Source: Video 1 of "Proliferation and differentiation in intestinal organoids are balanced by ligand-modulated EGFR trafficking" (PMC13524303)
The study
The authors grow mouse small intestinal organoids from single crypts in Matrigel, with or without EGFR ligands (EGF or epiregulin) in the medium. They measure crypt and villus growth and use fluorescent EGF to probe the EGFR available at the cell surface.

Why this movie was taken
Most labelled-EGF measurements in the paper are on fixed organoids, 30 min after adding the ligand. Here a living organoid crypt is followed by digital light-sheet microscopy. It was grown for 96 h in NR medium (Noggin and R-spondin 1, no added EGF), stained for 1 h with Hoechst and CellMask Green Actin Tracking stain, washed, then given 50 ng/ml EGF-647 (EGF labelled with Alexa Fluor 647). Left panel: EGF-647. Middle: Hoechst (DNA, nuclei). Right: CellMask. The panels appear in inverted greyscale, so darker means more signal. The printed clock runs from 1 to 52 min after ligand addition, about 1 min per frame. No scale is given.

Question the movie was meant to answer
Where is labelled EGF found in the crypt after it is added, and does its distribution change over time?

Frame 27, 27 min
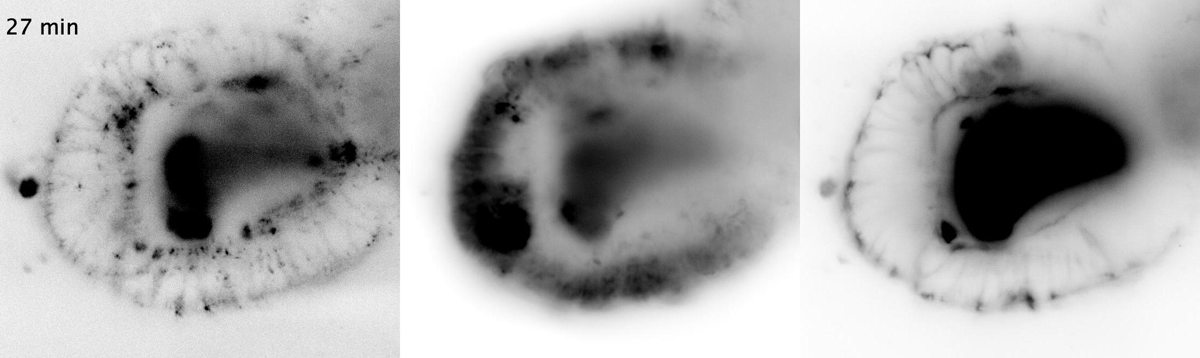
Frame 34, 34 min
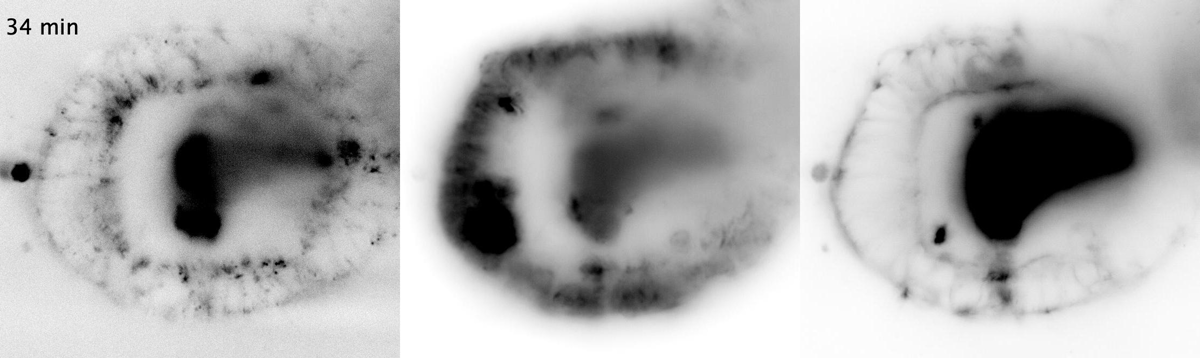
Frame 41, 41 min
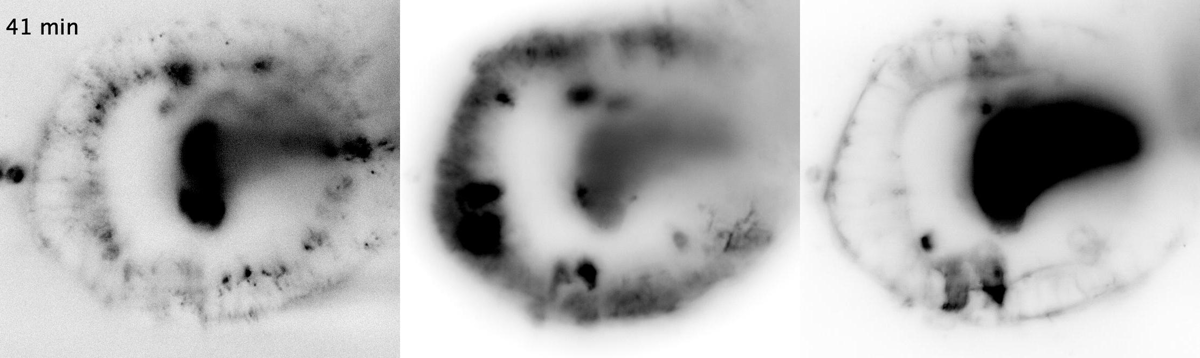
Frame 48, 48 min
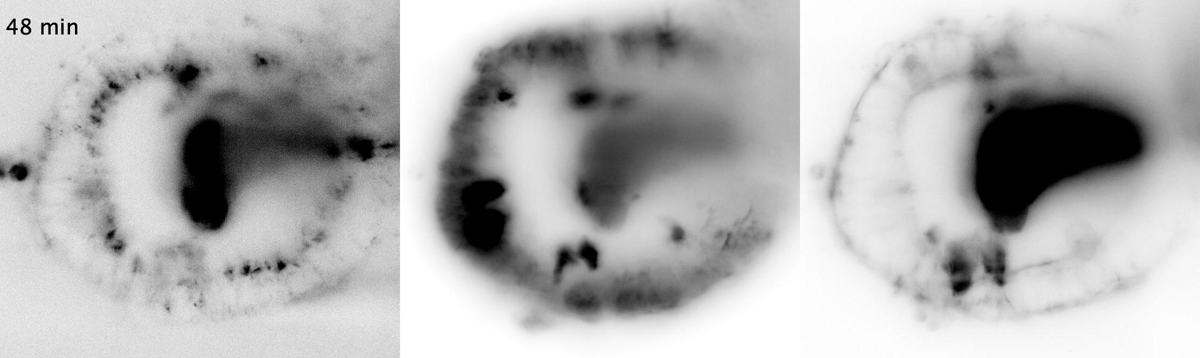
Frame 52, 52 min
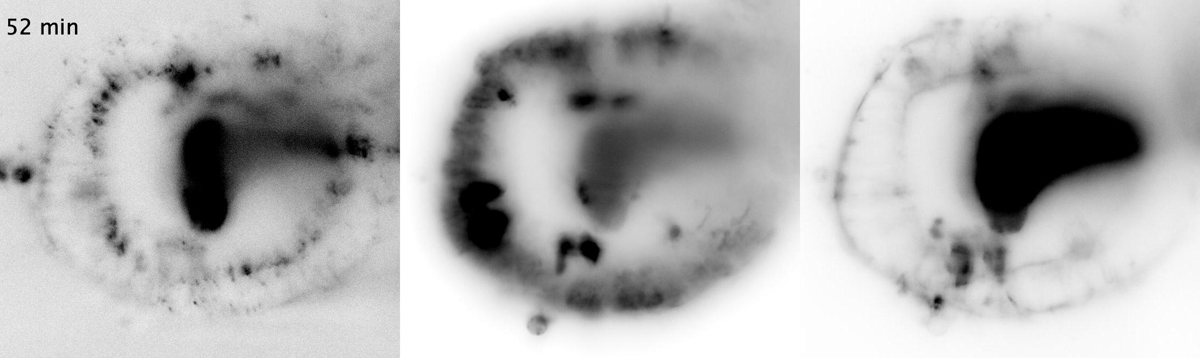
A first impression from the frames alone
Two adjacent cells take up both dyes one after the other, then shift toward the lumen. Seen: one lower-wall cell fills with CellMask from about 33 min and its neighbour from about 39-40 min. Each holds a compact Hoechst-rich body. From about 41 min these bodies edge beyond the neighbours' apical border while the CellMask fill pulls back from the basal side and pales. Established: epithelia extrude dying cells apically, and loss of viability changes dye retention. Inference: the delay of several minutes between direct neighbours suggests a linked event (sister cells, a signal passing between them, or local phototoxicity). The stain is an actin probe, so the fill could be actin reorganisation, a leaky membrane or lost dye efflux; Hoechst and some live actin probes are efflux-pump substrates. Drift could exaggerate the movement.

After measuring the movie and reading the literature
Two neighbouring crypt cells fill and shift lumenward
In one light-sheet movie of a mouse gut organoid, two adjoining crypt-wall cells filled with dye about six to seven minutes apart and then both moved toward the lumen, which looks like ordinary shedding of dying cells, although death was not tested and nothing shows that one cell affected the other.

What cannot be tested comes first. There is one movie, no z-stack, no death marker and no light-dose control, and the paper's figure of this experiment (Fig S2D) was not available. The event is two cells, one pair.

Within those limits the observation holds. In the lower crypt wall one cell's CellMask signal rises from 50 at 32 min to 134 at 34 min and later about 210; its neighbour's rises from 62 at 39 min to 189 at 44 min. Unaffected cells to the right stay at 28-51. None of 295 same-size wall boxes shows a comparable step at either time, and a blind scan picked the same two sites. Compact Hoechst bodies appear with each fill. In box averages the Hoechst step is exceptional for cell 2 but not for cell 1 (36 of 295 boxes as large), where the evidence is the visible body.

The EGF panel also steps up, but less convincingly: 8 and 2 of 295 control boxes step as much, and cell 2 ends at about the level its neighbour had reached anyway. I therefore treat entry of labelled EGF as possible, not shown.

The lumenward shift is more than drift. From 40 to 52 min the two bodies move 28 and 33 px, while right-hand neighbours' apical and basal borders move 13 and 7 px and the left-hand basal border 7 px. Both bodies end about 14 px beyond the right-hand apical line. The apparent withdrawal of the fill from the base is partly exaggerated by fading.

Apical extrusion of two dying, leaky cells explains this best. Death, leak and closure by neighbours are inferences. The main rival is movement through the section: section changes occur at 28-29 and 32-33 min, and the upper wall changes at 34-35 min. Against it, the nearby wall is steady while cell 2 brightens threefold in place.

The proposed link between the cells is not supported beyond order and adjacency. Of four other bright bodies inspected, none shows such a fill, though one appears in Hoechst at 35 min on the opposite wall and another leaves basally, so scattered damage or coincidence remains as likely.

The source paper already says that cell extrusions are visible in this crypt, and its legend marks cells protruding into the lumen. Extrusion of dying intestinal cells is established, and serial extrusion is known in EGFR-mutant fly embryos. What remains is a timed description of one pair: an ordinary event, clearly recorded.

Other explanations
1. Already-filled cells drifting into the section (about 0.2). For: right-wall CellMask correlation falls to 0.72 (f28-29) and 0.77 (f32-33, just before fill 1); top wall 0.59 at f34-35; right wall 0.90 at f38-39 as the outline at cell 2 changes. Against: right wall 0.91 (CellMask) and 0.95 (Hoechst) at f33-34 while the cell box is 0.62; cell 2 brightens threefold in place over f39-44 with the right wall at 0.91-0.98 in CellMask. Only z-stacks can settle it.
2. Whole-wall drift explains the shift (<0.05). Against: 15-26 px net of neighbours. About a fifth to a half of the raw movement is drift, depending on the border used.
3. Mitosis (0.05). For: rounded outlines. Against: no plate or anaphase seen; fill and one-way displacement.
4. Actin change only (0.05-0.1). Against: new Hoechst bodies; EGF-panel rise, weak in cell 2. Could add to the bright basal cap.
5. Lost efflux in living cells (0.05). Against: displacement beyond the border; PMC11567556 found organoid P-gp efflux little affected by light.
6. Seam or scaling (<0.03). Straight edges near x 204 and x 168-173 lie at different columns; no image-wide seam.
7. Shared autofluorescence of dying cells in all panels: compatible with the best explanation, and untested.
8. Signal from cell 1 to cell 2 (0.1, in addition to the best explanation): n = 1 pair.

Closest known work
NEAREST: PMC13524303 (source; passages opened) reports extrusion in this movie. Left as new: only the description and timing of one adjoining pair, its CellMask fill and net displacement.
PMC9499537 (passages opened): human colonic monolayers; apoptotic cells are extruded, an ERK wave spreads, neighbours move in. Same: extruded dying cell among responding neighbours. Differs: 2D human colon, extrusion mostly outside crypt compartments, no paired fill in passages read.
PMC10108703 (passages opened): EGFR-mutant fly embryos; one condensed cell moves apically, then others follow within about 24 min. Same: serial apical extrusion. Differs: mutant tissue and mass collapse; here wild-type-like organoid with EGF just added.
PMC11567556 (passages opened): dose-dependent light damage in mouse enteroids; no paired extrusion in passages read.
PMC9079111 (passages opened): organoid lumens hold extruded dead cells; prolonged Hoechst is toxic.
PMC10665386 (opening passages only): mouse enterocyte shedding can be RIPK1-dependent necrotic death; in vivo.
PMC3820262 (one keyword passage): LPS-induced shedding.
PMC8860846, PMC8789724 (not opened; search abstracts): extrusion mechanics reviews.

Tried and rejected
Corrected after rechecking: the first version called the rise equally clear in all three channels and said the neighbour showed no such EGF level. The control boxes do not support that: cell 1 Hoechst 36 of 295, cell 1 EGF 8 of 295, cell 2 EGF 2 of 295 but ending at neighbour level. The first version also listed an upper-wall CellMask patch as a comparable event; its body shows no lasting CellMask rise.
Also tried: image-wide seam search (none); registration and frame differences (no duplicate frames; section changes); merged Hoechst threshold (mixed body 1 with nuclei), replaced by per-body windows, where body 2 before f39 is only the nuclear band; the Hoechst event scan, dominated early by drifting bright bodies, was not used for counting deaths. No other movie of the paper exists to test repetition.

